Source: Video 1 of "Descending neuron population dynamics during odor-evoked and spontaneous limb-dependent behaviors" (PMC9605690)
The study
The authors image axons of many descending neurons (brain cells projecting to the ventral nerve cord) in the thoracic cervical connective of tethered adult female Drosophila on a spherical treadmill, while filming behaviour and delivering humidified air, apple cider vinegar (ACV) or methyl salicylate (MSC).

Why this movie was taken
It is a representative recording and its processing. A brain-restricted driver (otd-nls:FLPo; R57C10-GAL4, tub>GAL80>) expresses GCaMP6s (calcium sensor, cyan) and tdTomato (anatomical marker, red). Top left: fly from camera 5, with stimulus label (H₂O presumably humidified air). Middle left: fictive walking path; white turns gray after 2 s. Bottom left: 3D leg pose and current behaviour class. Top right: raw two-photon coronal (x-z) section after center-of-mass alignment. Middle right: motion-corrected, denoised %ΔF/F (blue low, red high). Bottom right: linear discriminant projection of neural activity, axes chosen to best separate behaviours; the dots are not explained. Behaviour was filmed at 100 fps, imaging at about 16 Hz; field about 82 µm wide. No clock; playback speed not stated.

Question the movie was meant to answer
How does activity across these axons relate, moment by moment, to the fly's behaviour and the odor delivered?

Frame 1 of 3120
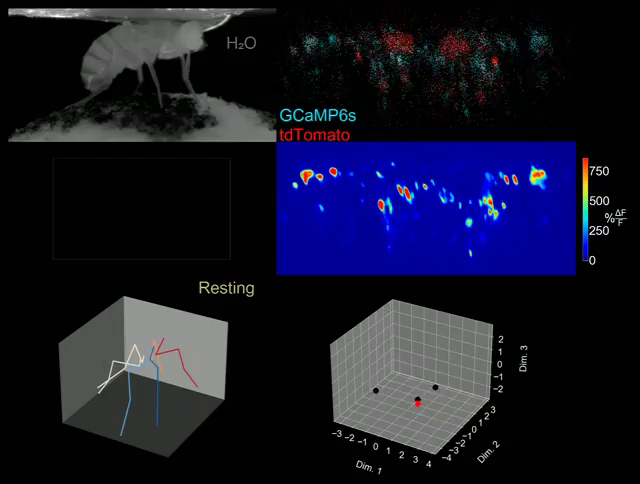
Descending neurons are the brain's narrow output channel to the body: their axons run through the neck connective to ventral nerve cord circuits that pattern leg movements. Here a brain-restricted driver labels many of them, so each small spot in the cross-section is probably one axon or a tight bundle. GCaMP6s brightens when spiking raises axonal calcium, while tdTomato marks anatomy largely independently of activity; its two large paired patches beside the midline may include the giant fibres. The experiment asks which axons follow walking, resting, grooming or other actions, and which follow odor.

The fly is now standing still: it is classed as resting, its legs are planted on the ball, no fictive path has been drawn, and the stimulus is presumably humidified air. Yet the population is not silent. Discrete axons at both lateral edges and in clusters nearer the midline show high ΔF/F, several near 750%, while most of the section stays near baseline. These neurons may be active during rest or posture, or their calcium may be left over from movement before the movie began, since GCaMP6s decays over a second or more. A single frame cannot separate these, and ΔF/F also exaggerates axons with dim baselines.

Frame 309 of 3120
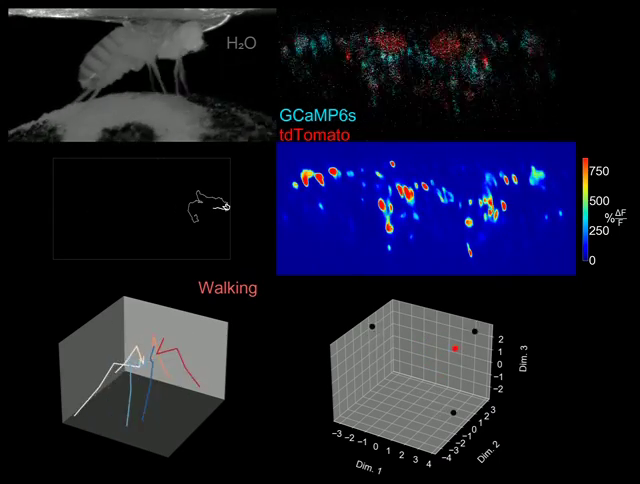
The fly is now switching spontaneously between actions: with humidified air unchanged, it goes from rest to walking, lifts its forelegs in about a second of head grooming, walks again, rests for about two seconds and resumes walking, ending in a tight looping path. This changing descending activity therefore needs no odor switch.

During the first rest, axons at both lateral edges dimmed, which supports the earlier idea that some of their calcium was left over from prior movement. An axon at the far right edge did the reverse: it climbed from near baseline and faded once the fly walked, so it may be active at rest. As the fly became active, the left lateral group recovered. A ventral axon left of the midline, nearly silent at the start, began to rise late in the first walk, climbed steeply through head grooming and peaked just afterwards. It then declined only slowly through walking and rest, so it may follow grooming or general arousal, or slow GCaMP6s decay may bridge the pause.

The left lateral axons are now brighter than the right while the path curls clockwise, an imbalance that could reflect turning but is unproven. The red dot, probably the current population state, has moved well away from its initial resting position; the black dots move with it, so they are probably its projections onto the plot's faces.

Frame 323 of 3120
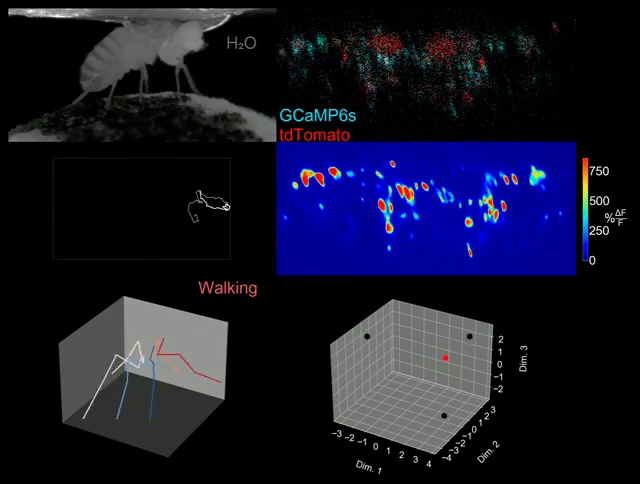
The fly is now sustaining forward walking without an odor change, and its descending population stays in nearly the same active state. The ball's surface rolls back beneath the body as a foreleg swings far forward and is planted again. The fictive path leaves the tight loop and keeps bending in the same clockwise sense. Because the loop is still drawn as recent path, this bout spans no more than about two seconds.

The legs step, yet the bright lateral and medial axons, including the ventral one left of the midline, hold almost constant ΔF/F. Such steady activity would fit a maintained drive, with ventral nerve cord circuits patterning individual steps, but GCaMP6s is too slow to reveal step-by-step firing. The left-right imbalance persists while the fly goes on turning the same way, so it remains compatible with a steering signal; a straight run would be needed to separate steering from walking drive. The population state shifts only modestly and without a clear trend, consistent with an unchanged behaviour.

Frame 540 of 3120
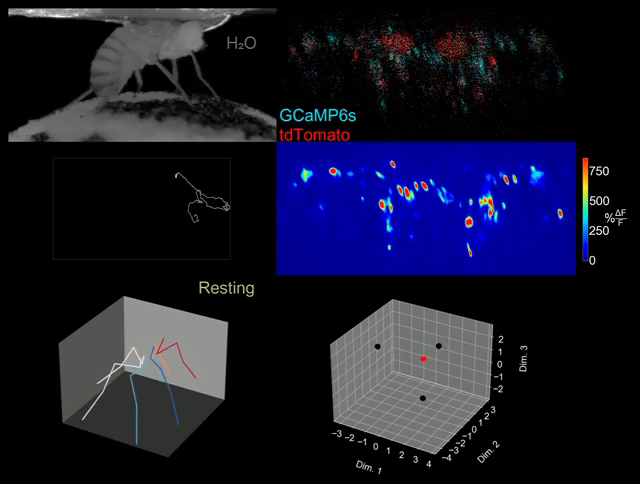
The fly has stopped walking, and its descending output is being reorganised rather than shut off. After a fairly straight run it stands with its legs planted, still in humidified air, and the trail of that run fades to old path, so rest has lasted well over two seconds. The left lateral axons dim progressively after the stop, and the right group dims too. This gradual loss fits firing that falls with walking, smoothed by slow calcium clearance, and the left-right imbalance shrinks with it. The ventral axon left of the midline also fades, but it had been declining steadily since just after head grooming, through the walk as well as the rest, so its loss is not tied to stopping.

Several medial axons stay bright, probably through continued spiking, since residual calcium should have fallen further. The far right-edge axon does the opposite of the lateral groups, rising again from near baseline to strong activity during rest, so it may report rest, posture or preparation to move. The population state leaves its walking position, then partly shifts back as the fly repositions its legs and the ball rolls slightly, still classed as resting; one such coincidence does not establish a link.

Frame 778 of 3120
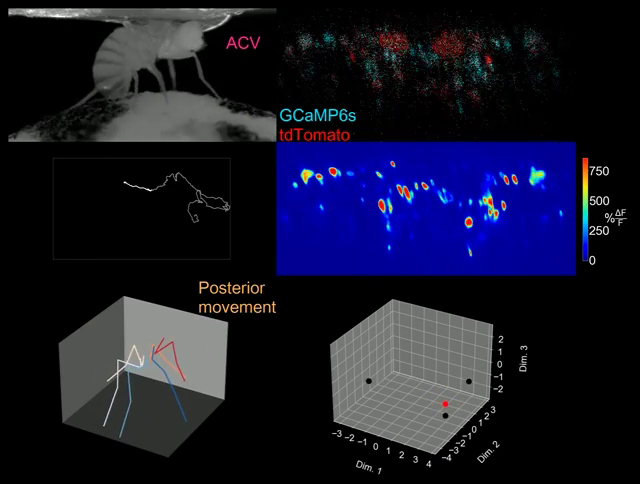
The fly briefly moves its hindlegs under a curled abdomen, walks, rests and walks again, and its descending population switches with these actions. In each walk, lateral axons on both sides brighten; they dim when the fly stands. The far right-edge axon does the reverse: it fades during the first walk, recovers over the following rest, is still bright as walking restarts, then falls again. This repeat strengthens the idea that it fires during rest, with slow calcium clearance explaining the lag. The population state likewise shifts away in walking, returns toward the centre in rest, and shifts out again.

Meanwhile ACV has replaced humidified air, but the last walk began more than a second beforehand, so the odor did not start it. The fly is now classed as making a posterior movement, yet its recent path shows it has just been walking, so much of the signal is probably carried over. A small axon on the medial side of the left lateral group is bright again after being nearly silent in rest. It was intense in the first walks and rose in the walk before this one, all in humidified air, so it does not need ACV and may carry walking or turning signals.

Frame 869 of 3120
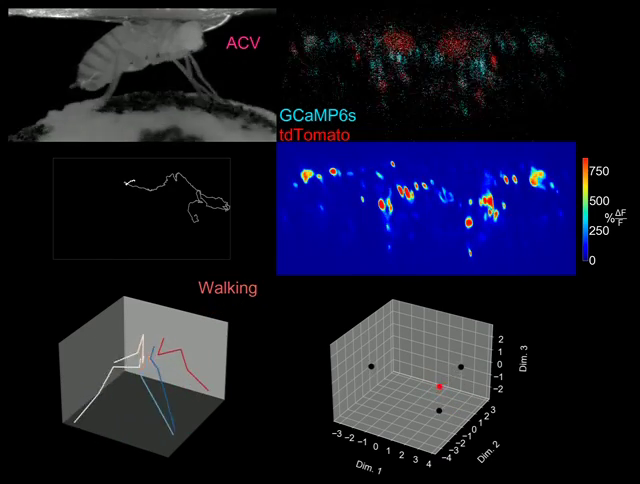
The fly uses its hindlegs without walking, rests briefly, then walks again, and its descending population follows this sequence under continuous ACV. A hindleg lifts and extends before being replanted while the fictive path stops growing. Over this posterior movement, the population state travels well beyond where it was, then returns part of the way in rest. That suggests a distinct activity pattern rather than only leftover walking calcium, although the axes were chosen to separate behaviours.

The small medial axon of the left lateral group keeps rising for about a second after walking stopped and dims by the new walk. Such a late peak points to firing during the posterior movement. Because this axon was also intense in earlier walks without ACV or hindleg lifting, it is specific to neither, and its fall while ACV persists argues against a sustained odor signal.

As walking resumes, the right lateral group and a right medial cluster brighten, and an outer neighbour on the right begins to rise from baseline. The path doubles back sharply, so the fly has either turned or backed up. These axons could contribute to that change, but one event cannot separate steering from general walking drive.

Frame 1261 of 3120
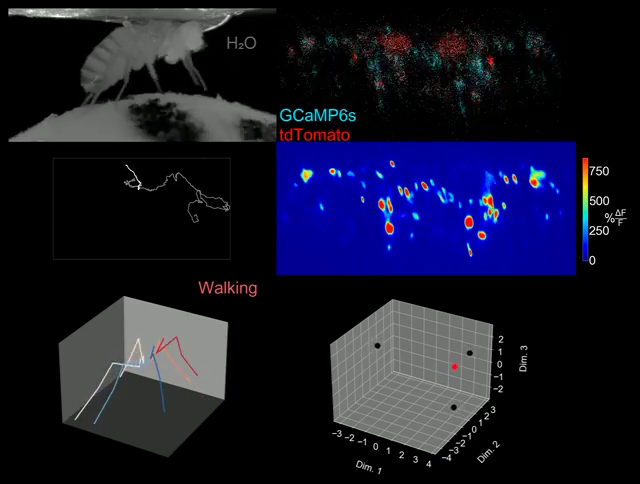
The fly walks, rests, then spends about five seconds alternating head grooming with foreleg rubbing before it rests and walks again, and its descending population moves into a distinct grooming pattern and back. With the forelegs raised, the fictive path stops growing, the left lateral group and the medial clusters on both sides dim strongly, and the right lateral group dims but partly recovers mid-bout. The ventral axon left of the midline, nearly silent during the last walk, becomes intensely active. Its earlier rise also came with head grooming, so this repeat favours a grooming-related signal over the general arousal I suggested before.

ACV gives way to humidified air mid-bout, yet grooming continues and the population state remains far from its walking position, so behaviour dominates this projection. Around that switch a ventral axon right of the midline and a small axon below each lateral group also brighten. Odor offset could contribute, but in the study's head-grooming averages the paired ventral axons and such lateral axons rise together, so grooming is the simpler explanation.

The small lateral pair falls with a time constant near one second once the forelegs drop, while both ventral axons stay bright into walking. Generic slow clearance therefore does not explain the ventral signal; these axons either keep firing or clear calcium unusually slowly. As stepping resumes, the lateral groups recover and the state returns toward walking, while the fly heads in a new direction.

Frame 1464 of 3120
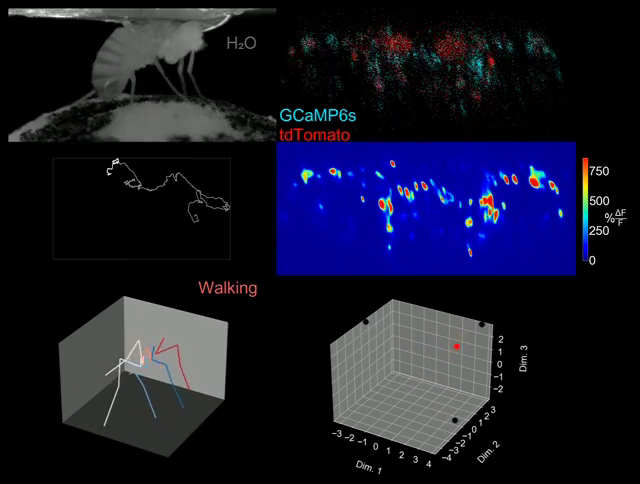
The fly walks, lifts its hindlegs, rests and walks again in humidified air, and its descending population changes at each transition. With the hindlegs raised, the population state leaves its walking position, then passes near the centre early in rest. This posterior movement occurs without ACV, so such a shift does not need that odor. The medial axon of the left lateral group rises again around it.

The far right-edge axon reappears during rest, stays bright as walking begins, then dims, a further repeat of its rest-related pattern. The ventral axon left of the midline fades over several seconds through posterior movement and rest, and its right counterpart fades somewhat faster, as expected once grooming has ended. A second, more dorsal axon beside that counterpart stays intense well into rest and drops only later; it was already bright before the grooming bout, so it need not report grooming.

As the path kinks and bends counterclockwise, the right lateral group, its outer neighbour and the right medial cluster brighten while the left lateral group changes less. A similar right-sided rise accompanied the earlier doubling back, also counterclockwise, which strengthens a link to turning or backing, though general walking drive may contribute.

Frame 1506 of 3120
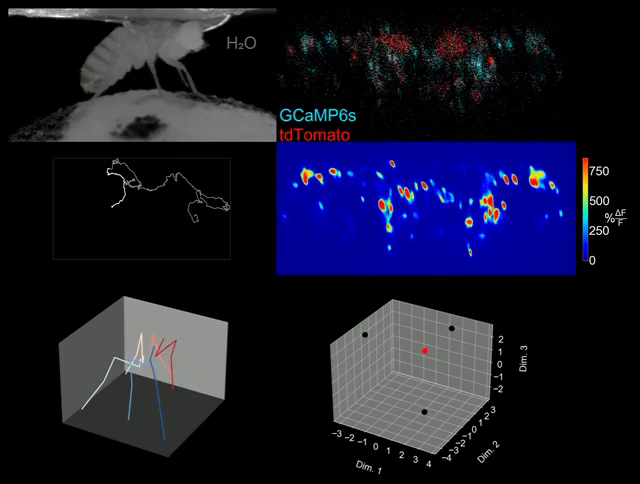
The fly keeps walking in humidified air and reverses its turning direction before slowing almost to a stop, and the balance of its lateral descending axons shifts toward the left. The path first hooks one way, then bends steadily the other way. As that second bend begins, the left lateral group intensifies and an axon within it, nearly silent before, becomes strongly active. The right group stays bright but its outer neighbour dims. The earlier right-sided rise accompanied a bend in the opposite direction, so this reversal favours a steering contribution, although slow calcium on the right blurs the comparison and one reversal is not proof.

The far right-edge axon dims further during walking, as its rest-related pattern predicts. At the end the path barely grows, no behaviour class is assigned, and the population state moves toward the centre. Both lateral groups remain bright, probably because GCaMP6s has not yet followed any fall in firing.

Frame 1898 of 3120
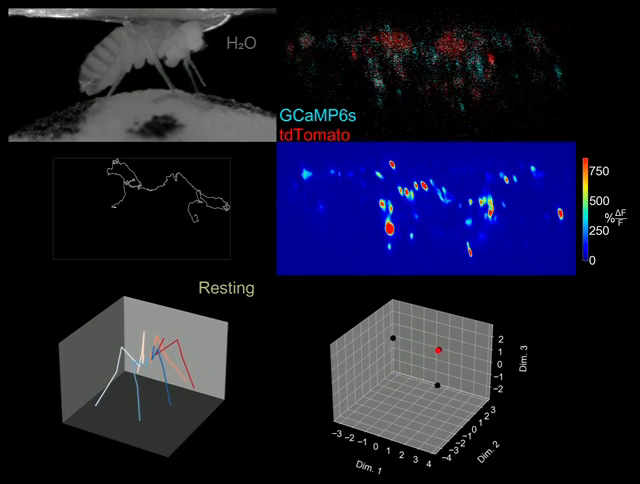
The fly ends its walk with intermittent front leg rubbing, the forelegs held off the ball, then grooms its head for about four seconds and rests, all in humidified air, and its descending population goes through distinct patterns for grooming and rest. The lateral groups dim, the right more completely, and the medial clusters dim in head grooming as they did in the previous bout. The population state swings to an extreme during head grooming and returns through the centre into a separate resting position.

The ventral axon left of the midline is only modestly active during rubbing but rises strongly through head grooming, its third such coincidence. This favours head grooming over foreleg use in general. The small axon below the left lateral group rises with it, while its right partner and the right ventral axon respond only weakly and late, so this bout is strongly left-biased; with no odor switch here, grooming alone can recruit them. The left ventral axon remains intense well into rest, long after its small neighbour has cleared, but it sits at the top of the ΔF/F scale, so a real decline could be hidden and continued firing is not proven.

The far right-edge axon partly recovers during rubbing and the brief stillness within it, falls to baseline in head grooming, then becomes strongly active in rest. Head grooming therefore seems to suppress it as walking does.

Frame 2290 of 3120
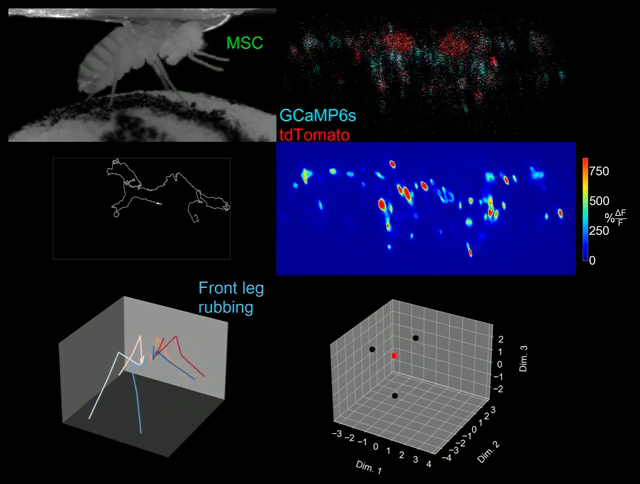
The fly rests at length, walks a tight clockwise loop and a straighter run, then stops with its forelegs held off the ball, mostly classed as resting with brief front leg rubs, and its descending population switches with each step. During rest the ventral axon left of the midline fades over several seconds. It stays modest as the forelegs rub, which further favours a link to head grooming rather than to raising the forelegs. A more dorsal medial axon on that side is intense in the rubs, but it had already risen during the walk, so it is not a foreleg-specific signal.

As walking starts, the lateral groups brighten, most strongly on the left, where the medial axon of that group surges from baseline. Both have dimmed by the late rubbing. Another left-sided rise with a tight turn supports a steering contribution. MSC replaced humidified air just before the walking label, but the fly had already begun to step, its path had begun to curl and the medial left axon had begun to rise almost a second earlier, so the odor did not start this walk.

The far right-edge axon fades in walking and recovers once the fly stops, even with the forelegs raised and occasionally rubbing, so it does not need all legs planted.

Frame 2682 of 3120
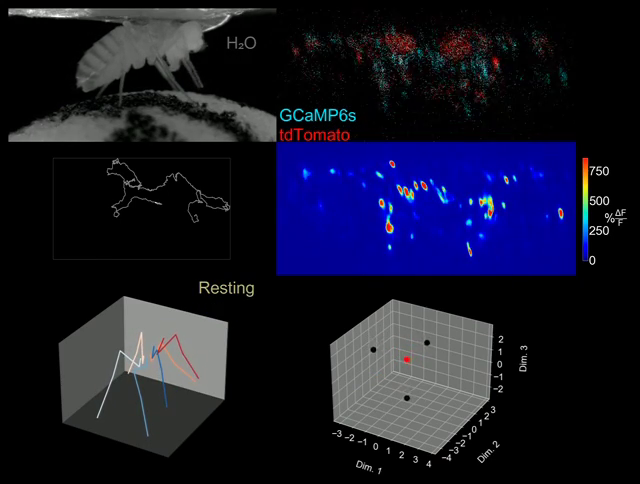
The fly stays in place and moves between foreleg rubbing and rest, then grooms its head and rests again, and its descending population makes a brief excursion to the grooming pattern. The first rest occurs while MSC is still present, so the odor is not sustaining locomotion. With the forelegs raised in head grooming, the population state reaches an extreme, then returns to its resting region.

The ventral axon left of the midline brightens with grooming and peaks as it ends, a fourth coincidence, then fades slowly in rest; this fits slow clearance in this axon or firing that outlasts the movement. Its right counterpart also brightens, less strongly, and the small axons below both lateral groups rise with the grooming and clear quickly afterwards. MSC gives way to humidified air just before grooming, so an odor-offset contribution remains possible. These axons also rose in an earlier grooming bout with no odor switch, however, so offset is not required.

The left medial clusters weaken in head grooming and recover in rest, repeating their earlier suppression. The far right-edge axon falls to a fraction of its level during grooming and recovers in rest, suggesting that it is suppressed in both walking and head grooming but not rubbing.

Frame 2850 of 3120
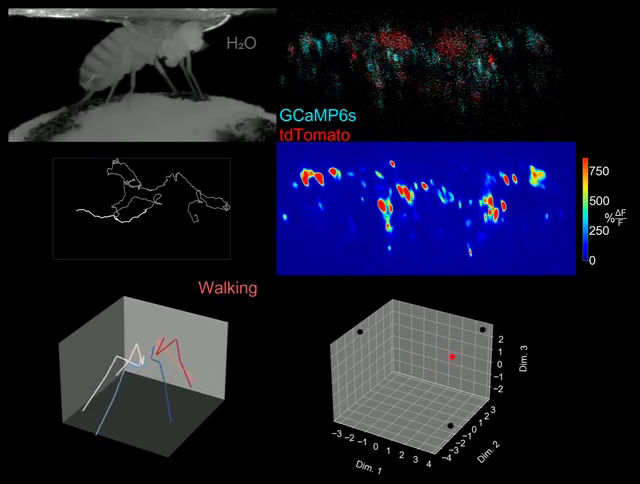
The fly ends its rest and walks spontaneously in unchanged humidified air, and its descending population moves from resting back to walking output. The left lateral axons brighten faintly as a foreleg lifts, before the path visibly grows, then surge as the fly turns through a tight loop. The right lateral group follows more slowly, becoming bright only as the fly straightens into a longer run. This is a third tight loop with left-biased activity, which supports a steering contribution. The left group stays intense on the straighter run, however, so it probably also carries general walking drive, though lingering calcium could contribute.

Medial clusters on both sides intensify as well. The far right-edge axon is still bright at walking onset, then fades to baseline, another repeat of its suppression in walking. The ventral axon left of the midline declines gradually, as expected once grooming has ended. The population state shifts slightly during late rest, then settles in the walking region, but that small early shift is not clear evidence of preparation.

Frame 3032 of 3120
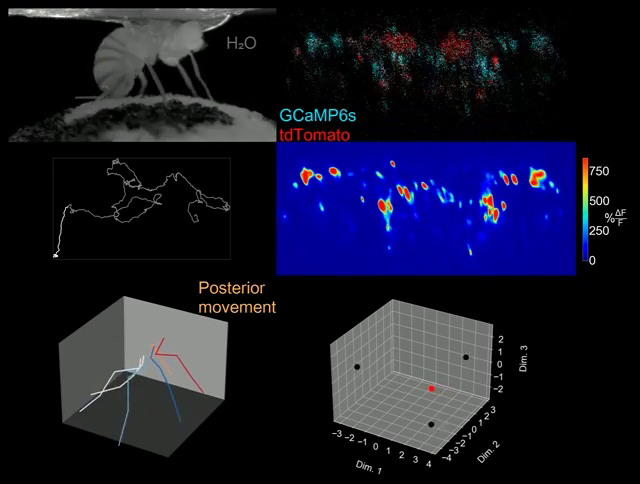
The fly alternates between walking and posterior movement, with a brief rest, in unchanged humidified air, and its descending population shifts state without losing its active lateral and medial signals. During the first pause the fictive path nearly stops growing, the abdomen curls and a hindleg lifts behind it. The population state leaves its walking position and starts only a partial return as stepping resumes. It moves further back during the rapid straight run, then away again when a hindleg extends backward and the run ends. This repeat without an odor switch supports a posterior-movement pattern, probably a reweighting of axons over lingering walking calcium.

Before the run the fly manoeuvres almost in place and departs in a sharply new direction, turning counterclockwise. The right medial cluster intensifies during this phase, the outer right neighbour rises from baseline, and the right lateral group is strongest at the end, while the medial axon of the left group has fallen well below its level in the preceding clockwise walk. That fits a steering-related change in balance, although the timing is loose. This medial left axon partly recovers through the run and the final posterior movement. Since it is stronger in walking turns, posterior movement can be only part of what drives it.

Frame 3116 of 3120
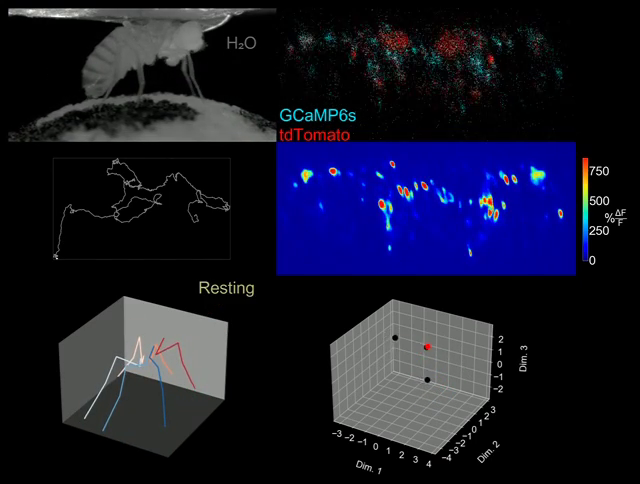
The fly ends the movie at rest in unchanged humidified air, and its descending output settles more slowly than its legs. The hindleg is replanted early and the run fades to old path, so more than two seconds pass; one foreleg briefly reaches forward and returns. Over this rest both lateral groups dim steadily, while the population state drifts upward out of its posterior-movement position and levels off near the end. This lag fits declining firing blurred by slow calcium clearance.

The far right-edge axon stays near baseline at first, then climbs to strong activity. Such a late rise is not residual calcium, so it probably reflects renewed firing once the fly has settled, a further repeat of its suppression in walking.

The medial axon of the left lateral group and the outer right neighbour fall to near baseline within about two seconds, faster than the lateral groups around them, as expected for signals that need walking, turning or posterior movement. Several medial axons remain bright, so rest is a distinct pattern of descending activity rather than silence.

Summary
Descending neurons carry brain output through the neck connective to ventral nerve cord circuits that drive the legs. In their axons, GCaMP6s reports activity as calcium, smoothed over a second or more. Times are frame numbers; the two-second path trail lasts about 60 frames, so the movie covers roughly 104 s in real time.

The fly began at rest with many axons already bright (1), then walked and groomed spontaneously by 309. Lateral axons on both sides rose in repeated walks and fell in rest (540, 778). Posterior movement shifted the population state under ACV (869) and in humidified air (1464, 3032). Head grooming by 309, 1261, 1898 and 2682 came with strong activity in a ventral axon left of the midline. In the last three of these bouts, the left medial clusters and the left lateral group were weak, and a right ventral axon and a small lateral pair joined unevenly. Turns changed the left-right balance (1464, 1506, 2290, 2850). The last run gave way to rest, with fading lateral groups and a rising far right-edge axon (3116). Several medial axons remained bright in most rests, so rest changed the pattern of descending activity without silencing it.

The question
The movie answers partly. Behaviour accounts for most of the visible changes: lateral axons follow walking (540, 778, 2850), the left ventral axon follows head grooming (309, 1261, 1898, 2682), and the far right-edge axon is suppressed in walking and head grooming (778, 1898, 2682, 3116). The projection separates behaviours too, but its axes were chosen to do so. Odor has no clear effect: walking began before ACV (778) and before MSC (2290), grooming outlasted ACV (1261), and the fly rested in MSC (2682). Both odor offsets fell close to head grooming, but grooming without an odor switch (1898) recruited the same left-sided axons. Two odor presentations, overlapping with behaviour changes, cannot exclude odor-tuned axons. Slow calcium blurs moment-by-moment timing, and correlation does not show that these axons drive the actions.

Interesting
1. Head grooming recruits the two ventral axons unequally: the left one in every bout, the right one strongly only once (1261, 1898, 2682). The study's companion movie links asymmetric activity in a putative pair, DNx01, to uneven leg contact with the two antennae, so this pair may carry antennal touch feedback rather than a grooming command. The side view here does not show which antenna is touched. The left axon decays over roughly 6 to 15 s, against about 1 s in the small lateral grooming axons, and saturates the display in one bout, so lasting firing and slow clearance remain open. I am confident in the association, moderately in the identity. Test by deflecting one antenna at a time, with electrophysiology for the persistence.

2. The far right-edge axon falls in walking and in strong head grooming, yet recovers in every longer rest, including the first, and between foreleg rubs (309, 1898, 2290, 2682, 3116). The study's resting averages show a similarly placed axon rising in what appears to be the same fly. It may promote stillness or posture, or be inhibited by locomotor circuits. The pattern is well repeated in this fly; its function is a guess, and no matching left axon behaves this way. Test by optogenetic activation during walking, and look for its partner in other flies.

3. The medial axon of the left lateral group surged in five clockwise bends (309, 1506, 2290, 2850 and the first walk), while the outer neighbour of the right group rose in three counterclockwise ones (869, 1464, 3032). In other recordings turning velocity follows the right-left difference in the descending neuron DNa02 (PMC12279373), so these could be steering neurons, added to general walking drive in the larger groups. My confidence is moderate: the left axon also rose in two gently curved walks and around posterior movement, and the two need not be the same cell type. Test by regressing each axon on measured rotation, then by unilateral stimulation.

